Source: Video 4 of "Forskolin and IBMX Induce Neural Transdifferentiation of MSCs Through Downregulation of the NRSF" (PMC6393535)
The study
The authors treat rat bone marrow mesenchymal stem cells (MSCs) with forskolin and IBMX (FI), which raise cAMP, to push them towards a neural-like state, and test whether the transcriptional repressor NRSF is involved.

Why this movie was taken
It belongs to the dopamine tests on cultured MSCs transfected with a plasmid and kept in FI for 4 days. By the text, Video 4 is the NRSF-overexpressing culture (pCMV-myc-NRSF) and Video 3 the empty-vector control; no label in the frames confirms this, so the condition is not certain. Cells are loaded with the calcium dye Fluo-4 and filmed on a confocal microscope. Colour is a spectral intensity scale: cooler (blue) is lower, warmer (green to red) is higher signal. Single panel. The methods give one image per 1.137 s and dopamine (100 µM final) added in buffer after 15–20 images, but also 200–300 images per recording; this file has 500 frames, so its timing is unsure. No scale is given.

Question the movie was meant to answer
Does the Fluo-4 signal change in these cells after dopamine is added, and if so in which cells, when and how strongly?

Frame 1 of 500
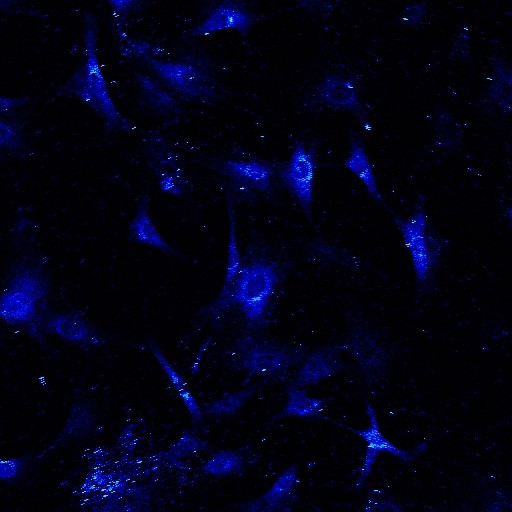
These are rat mesenchymal stem cells after four days in forskolin, which drives adenylyl cyclase, and IBMX, which blocks cAMP breakdown. Sustained cAMP pushes them toward a neural-like state; NRSF normally represses neuronal genes, so overexpressing it, the likely condition here, should oppose that shift. Dopamine will test whether the cells have a working receptor pathway coupled to calcium. Dopamine receptors signal mainly through cAMP, so a calcium rise would need a further link, such as phospholipase C and IP3-driven release from the ER, or entry through membrane channels.

The cells appear to be at rest: Fluo-4 is in the low range in nearly every cell body, and no cell stands out as strongly activated. Many cells are compact, with two or more thin processes, and one is star-shaped; others are broad and faint. This shape fits cAMP-induced retraction of the cytoskeleton and does not by itself prove neural identity. In several cells a brighter ring surrounds a dimmer nucleus, probably where ER and other organelles crowd. The granular signal in one spread cell may be dye trapped in vesicles. Because Fluo-4 brightness also depends on loading and cell thickness, each cell's later change matters more than these differences between cells.

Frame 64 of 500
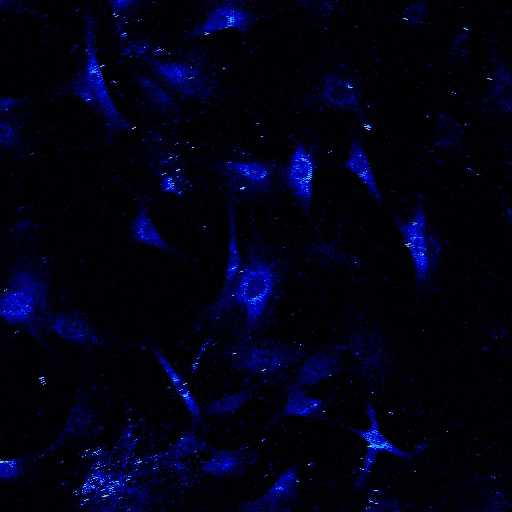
The cells hold their calcium steady over this interval: no cell body or process shows a sustained rise in Fluo-4 signal, and the small differences are no larger than flicker between frames. Calcium pumps at the plasma membrane and ER are probably balancing leak into the cytosol.

Whether this is rest or a failure to respond depends on when dopamine arrived. If file frames match acquired images, it was added around frames 15–20, and the cells have not responded so far; if the file is stretched or starts differently, this may still be baseline. The flat signal therefore cannot yet be credited to NRSF.

MSCs in other studies often show spontaneous calcium oscillations, but these can take minutes per cycle, so their absence here is weak evidence, and a brief spike could fall between the sampled frames. The grains in the spread cell stay in place, which favours compartmentalised dye over transient calcium release.

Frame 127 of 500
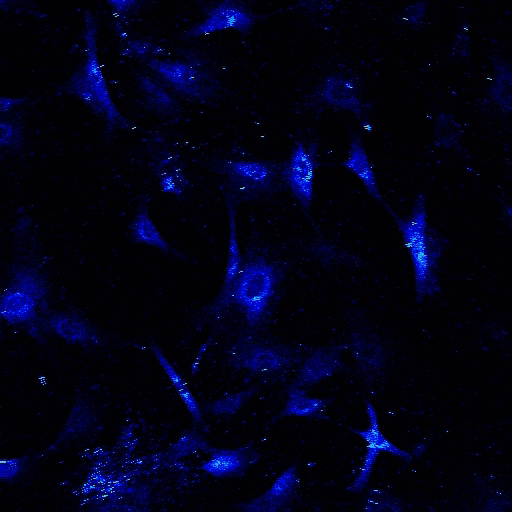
Individual cells have begun to raise their calcium, at different times. The compact cell beside the granular spread cell is still at baseline at frame 85, is clearly brighter across its body by frame 95, holds through about 117 and has partly faded by 127. This fast rise and slower fall fits calcium entering the cytosol, probably from IP3-sensitive ER stores or through membrane channels, then being cleared by pumps. By frame 127 the elongated cell joined to its neighbour by a thin process is also brighter, especially in its lower half. Both rises are modest on the intensity scale.

Most other cells, including the star-shaped one, stay near baseline, so dye loading or focus is an unlikely cause. If dopamine arrived around frames 15–20, a lag of over 65 frames and the staggered onsets fit spontaneous MSC oscillations at least as well as a direct receptor response. If it was added later, the first rise could be an early response.

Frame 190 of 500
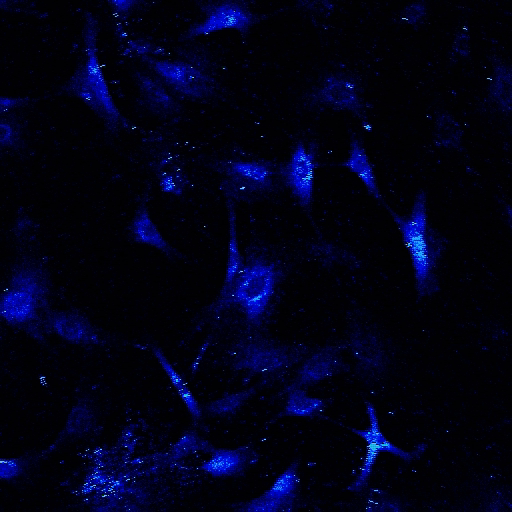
The cells still show no shared calcium surge; a few hold or build raised levels on their own schedules. The elongated cell joined to its neighbour by a thin process peaks near frame 150, about one and a half times its starting Fluo-4 signal, and is only slightly weaker by 190. A rise this prolonged suggests that calcium influx, perhaps store-operated, or continued ER release is offsetting the pumps. Its partner does not follow, so the process is not visibly passing on a calcium wave.

The compact cell beside the granular one does not clear back to rest: after its spike it settles by about frame 135 at nearly twice its baseline and stays there, a small plateau in which supply and clearance balance. The star-shaped cell rises by about a third, peaking near 150. The lower-edge cell climbs slowly and reaches about 1.7 times its baseline by 190, and the tapered cell at the upper edge creeps up by about a quarter. These gradual ramps suggest slowly growing leak, influx or IP3 production, whereas most other cells, including the perinuclear-ring cell, stay flat, so focus drift does not explain them.

This uneven, unsynchronised activity still fits spontaneous signalling at least as well as a dopamine response.

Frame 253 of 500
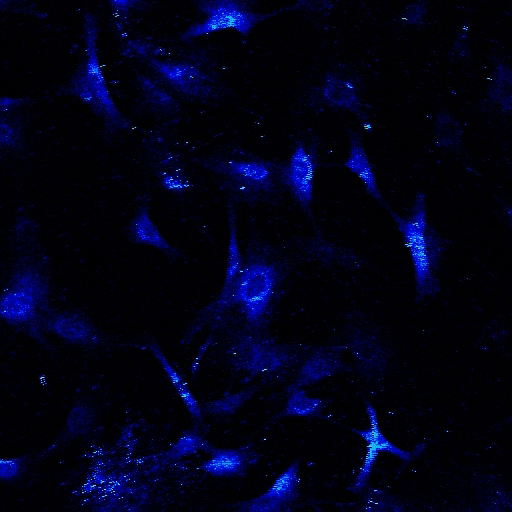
Calcium is mostly subsiding in the cells that were active alone, until several cells turn upward together at the very end. The lower-edge cell completes its own transient, peaking near frame 203 at almost twice its baseline and then falling, and the elongated cell drops steadily from its earlier peak but remains above baseline, so pumps are overtaking the calcium supply in both. The star-shaped cell stays modestly raised. The broad, tapered cell at the upper edge continues a slow climb that has brought it about 40 percent above its starting Fluo-4 signal, so its supply has been edging ahead of clearance well before any sharp change.

Between about frames 251 and 253 the tapered cell steps up by a further quarter, and the compact cell beside the granular one, the lower-edge cell, the star-shaped cell and the small ring-shaped cell beside the compact one also begin to rise. With only two or three raised frames this is provisional, but cells at opposite edges of the field turning upward within a few frames would be unlike the earlier, separate rises and would point to a common trigger.

The cell with the bright perinuclear ring and most other cells have not changed. Without a marked addition, the start cannot yet be tied to dopamine, nor used to judge NRSF.

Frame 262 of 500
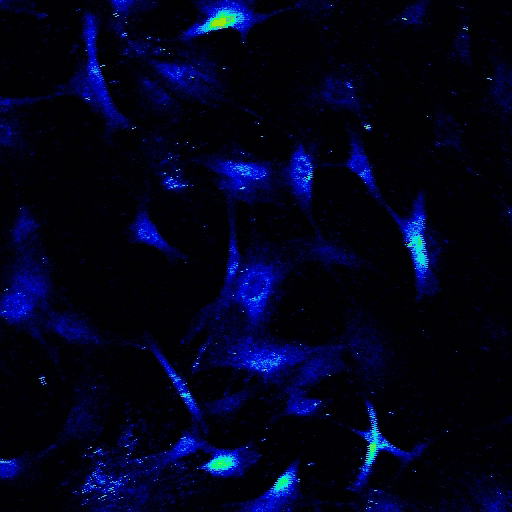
Calcium now rises in several separate cells almost together, the first shared response in this movie. The tapered cell at the upper edge, the compact cell beside the granular one, the small ring-shaped cell next to it, the lower-edge cell and the star-shaped cell all start within about frames 251-254; the tapered cell is simply the steepest, tripling its Fluo-4 signal by about 259. The broad cell below the perinuclear-ring cell follows from about 256, then the elongated joined cell, slowly from 256 and more steeply after 260. In the star-shaped cell the arms rise first, while its centre still lags. The upper-central cell is beginning to brighten by 262. The elongated cell's partner and the perinuclear-ring cell have risen by only about a tenth, so focus drift alone is unlikely.

Responders at opposite edges of the field that start within a few frames suggest a stimulus arriving through the medium rather than a wave passed between contacts. Dopamine arriving around here would fit. Fluid disturbance or released ATP could do the same. Receptor-driven ER release could produce such rises; thin arms, with more membrane for their volume, would be expected to show it first. If this is the NRSF culture, calcium signalling persists in some cells, though transfection of each cell is unknown.

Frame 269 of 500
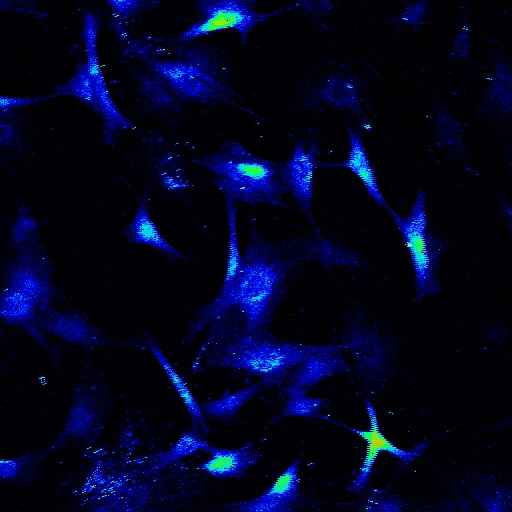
The calcium response is still recruiting cells, each after its own delay. The upper-central cell, already creeping up by about frame 260, climbs steeply from 262-263 to a strong Fluo-4 signal by 267-269, and the small triangular cell nearby rises over almost the same frames. The cells at upper left, the cell at the left edge and the thin spindle beside the perinuclear-ring cell start during this interval too. In the star-shaped cell the rise jumps from the arms into the centre, which reaches half its peak at about 267 and makes this the brightest cell in the field by 269; this inward spread fits calcium-induced release or diffusion. The early responders hold raised levels, so release or influx still keeps pace with the pumps.

The elongated cell's partner, which had lagged, now rises too, first at the end facing the elongated cell (about 266) and then through its body (268-269). Gap-junction transfer along their shared process is possible, but unconnected cells also start late, so a slow response of its own explains it nearly as well.

In the upper-central cell the cytoplasm rises about five frames before an inner oval, probably the nucleus, as expected if calcium enters through nuclear pores. Its immediate neighbour has barely begun to change, arguing against a fast contact-spread wave. The stimulus remains unidentified.

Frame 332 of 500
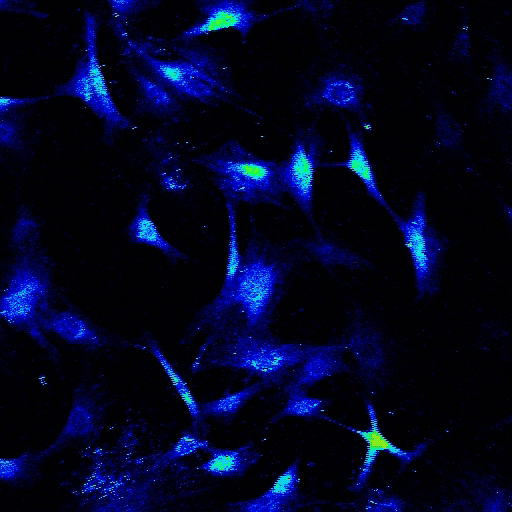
The calcium response reaches nearly the whole field by about frame 290 and then gives way to partial recovery with oscillation. By 279 the cells at upper left, the broad cell with a bright oval near the top and the perinuclear-ring cell have risen two- to three-fold, the last filling in across its dim centre. The upper-right cell is last, nearly tripling by about 300 over its centre as well as its ring, which focus would not easily explain. Even broad, faint cells rise two- to three-fold from their own low baseline.

The upper-central cell's neighbour rises at about 277, after the elongated cell (260) and then its partner (269). That order fits signalling along their processes, perhaps through gap junctions, but the upper-central cell abutting it had risen at 265 without triggering it, so separate delays explain it too.

Most strong responders peak between about 270 and 290. The compact cell beside the granular one, the tapered, lower-edge and upper-central cells then dip and rise again before 332, at different times, and the star-shaped cell reaches its low near 320, while the upper-left cells fall smoothly. In adipose stem cells such oscillations need IP3-driven release and are cleared by ER and plasma-membrane pumps (PMC8533133); a similar cycle is probable here. No responder returns to baseline, which suggests continued influx, perhaps with the stimulus still in the bath.

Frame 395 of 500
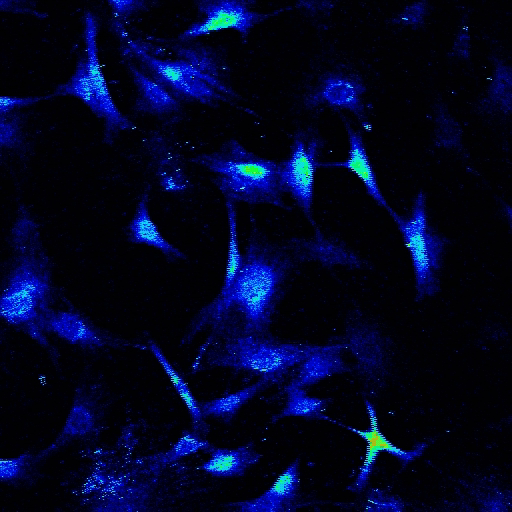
The responding cells hold calcium above rest, but several keep oscillating around that raised level instead of sitting on a flat plateau. The compact cell beside the granular one and the lower-edge cell fall until about frame 370 and then recover by 391-395, roughly 60 frames after their previous maxima. The upper-central cell's neighbour and the elongated cell's partner rise to second peaks near 361 and then decline, so they return by 395 to about where they were at 332. The star-shaped cell, the brightest in the field, also peaks again near 358, below its first peak, and then eases. These cells are out of step, and the upper-left, triangular and broad lower cells show no such swings, so lamp or focus changes cannot explain them.

Such cycles would be expected if IP3 receptors open, are inhibited by high calcium, and reopen as pumps refill the ER; influx, perhaps store-operated, would be needed to sustain them this long. The lack of a shared rhythm between linked cells suggests that each cell runs its own balance of channels, stores and pumps, although the neighbour and partner peak together and could be coupled. The swings shrink with time, as if drive or store content is waning.

They do not identify dopamine as the trigger, and if this is the NRSF culture, they show calcium signalling persisting without revealing how NRSF altered it.

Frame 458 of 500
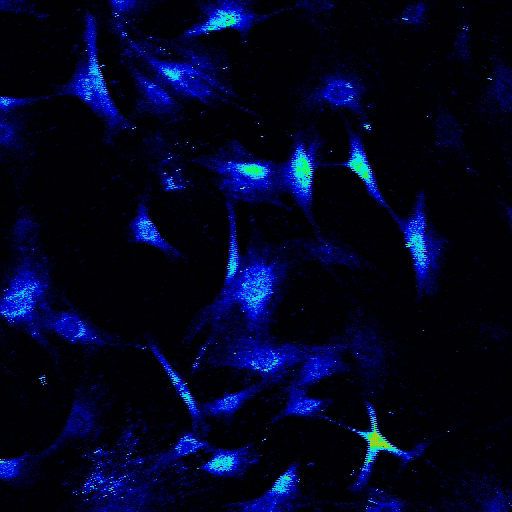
Calcium clearance is slowly gaining on supply in many cells, while the oscillating ones swing less and others keep their plateau. The tapered cell at the upper edge loses the most, nearly a fifth of its Fluo-4 signal, and the upper-central and triangular cells each lose about a tenth or more. The lower-edge cell dips to a low near frame 442 and is rising again by 458, while the compact cell beside the granular one drifts down. The upper-central cell's neighbour passes a low near 410 and climbs to another maximum by the end of the interval. The star-shaped cell stays nearly level and remains the strongest in the field, and the two broad cells at the left edge hold the highest levels they have reached.

Pumps probably now exceed a waning influx in the fading cells, perhaps because receptors are desensitising or stores are refilling and closing store-operated channels. Dye bleaching could add to the fade, but cells that hold level or rise again argue against it as the only cause. The neighbour and partner no longer move together: the partner fades slightly as the neighbour rises, which gives little sign of tight coupling between them. No new cell joins, so the response looks late-phase, with its trigger still unidentified.

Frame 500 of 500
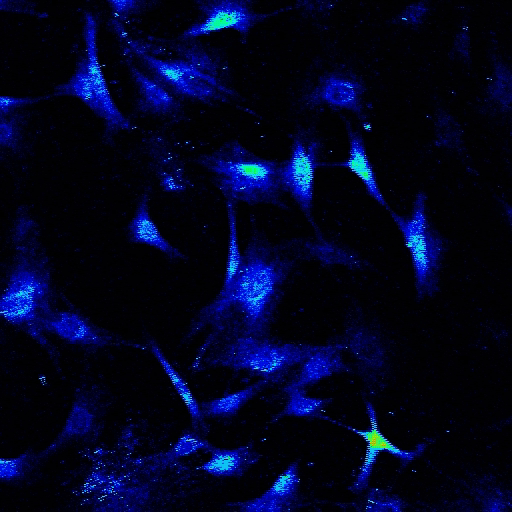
The calcium response ends as an uneven, slowly decaying plateau, with no cell back to its early resting pattern. The upper-central cell's neighbour falls most, by about 15 percent after its maximum near frame 460, and the elongated cell's partner, the compact cell and the lower-edge cell lose a little, so pumps are gaining on influx in all of them. In the perinuclear-ring cell the centre loses only a few percent of its Fluo-4 signal and flickers between frames; it stays more than twice as bright as at rest, so nuclear calcium, if that is what fills it, has not cleared.

The tapered upper-edge cell rises again by about a tenth from a low near 453, so its fade was not a steady recovery, and uniform dye bleaching cannot explain the pattern. The star-shaped cell stays strongest, although it too declines slightly, at its centre as well as overall.

Overall, nearly all clearly visible cells responded after about frame 251, with different delays and strengths, and most still keep half or more of the rise they gained. Dopamine is a plausible trigger, but its timing is unmarked. This recording alone cannot show whether NRSF weakened the response.

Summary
These rat MSCs keep cytosolic calcium low by balancing entry and ER release against pumps; Fluo-4 reports shifts in that balance. Most cells were quiet until about frame 251. The exceptions were unsynchronised: the compact cell beside the granular one more than doubled at about frame 95 and stayed raised, the elongated joined cell rose by 127, the star-shaped cell peaked near 150, the lower-edge cell near 203, and the tapered upper-edge cell crept up by about 40 percent. From 251 to 254 separated cells began to rise together, the tapered cell most steeply. More cells joined through about 290, each with its own delay, until nearly the whole field had responded. Signals then fell only part-way. Several cells oscillated around the raised level, out of step and with shrinking swings, while others declined smoothly or held. The star-shaped cell was the brightest from about 269. At frame 500 most cells still kept half or more of their rise.

The prolonged elevation suggests continued influx, perhaps store-operated, after or alongside ER release, although slower pumping is possible. Near-synchronous onset in distant cells favours a stimulus in the medium. At 1.137 s per frame, frame 251 would be nearly five minutes in, but that timing is unsure.

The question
The movie answers this partly. Fluo-4 signal clearly rises after about frame 251: compare frames 1 and 190 with 262, 290 and 395. The tapered, compact, lower-edge and star-shaped cells start first, with the broad lower cell and elongated cell a few frames later; the upper-central and triangular cells, the elongated cell's partner and the upper-central cell's neighbour follow by about 277, and the upper-right cell at about 282. The tapered, star-shaped and compact cells reach roughly four times their early level; most others, including broad, faint ones, gain about two- to three-fold. About 38 of 48 sampled bright regions rise by more than 1.3-fold.

Dopamine is a plausible trigger, but its addition is unmarked, and released ATP or fluid disturbance could also act. If dopamine came at frames 15-20, the lag is more than 230 frames. Dopamine could reach calcium through D1-D2 receptor pairs that couple to Gq and phospholipase C (PMC5900862), or perhaps through alpha1-adrenergic receptors, which raise calcium in some MSCs (PMC5011778). The companion Video 3, probably the empty-vector control, also stays largely quiet past frames 15-20. Its cells rise mostly from about frame 129, spread over more than 150 frames, and about 36 of 51 regions respond before it ends. The fraction responding therefore does not look clearly reduced here, but single fields, uncertain timing, different lengths and uncalibrated Fluo-4 prevent a conclusion about NRSF.

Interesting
First, after the shared rise several cells oscillate: the lower-edge cell peaks near 275, 337, 400 and 462, the compact cell near 270, 335 and 391. At 1.137 s per frame this is about 70 s per cycle. In adipose stem cells, an ATP loop triggers oscillations that IP3-dependent release sustains (PMC8533133). Confidence is high that the swings are real, since they are out of step, and low for their cause. Apyrase, IP3-receptor block and calcium-free medium would discriminate.

Second, cells with raised calcium beforehand, including the slowly climbing tapered cell, tended to respond sooner (rank correlation about -0.56 in 26 cells). Prior activity could mark fuller stores or more sensitive IP3 receptors. A few cells drive this, so confidence is low to moderate. Longer baselines, store-content measurements and more cells would test it.

Third, the elongated cell, its partner and the upper-central cell's neighbour, linked by thin processes, rise in that order (about 260, 269 and 277), and the partner rises first at the end facing the elongated cell. This could be gap-junction signalling, but the upper-central cell abutting the neighbour rose at 265 without setting it off, and separate delays fit too. Confidence is low. Blocking gap junctions, testing dye transfer or cutting a process would discriminate.

Fourth, the perinuclear-ring cell's dim centre about triples during the response and remains high at 500, and in the upper-central cell the cytoplasm rises about five frames before the probable nucleus. Calcium may enter nuclei, where it could influence CREB-dependent transcription, already a target of cAMP. Confidence is moderate for the filling and low for its role. Nuclear-targeted indicators, z-stacks and phospho-CREB staining would help.

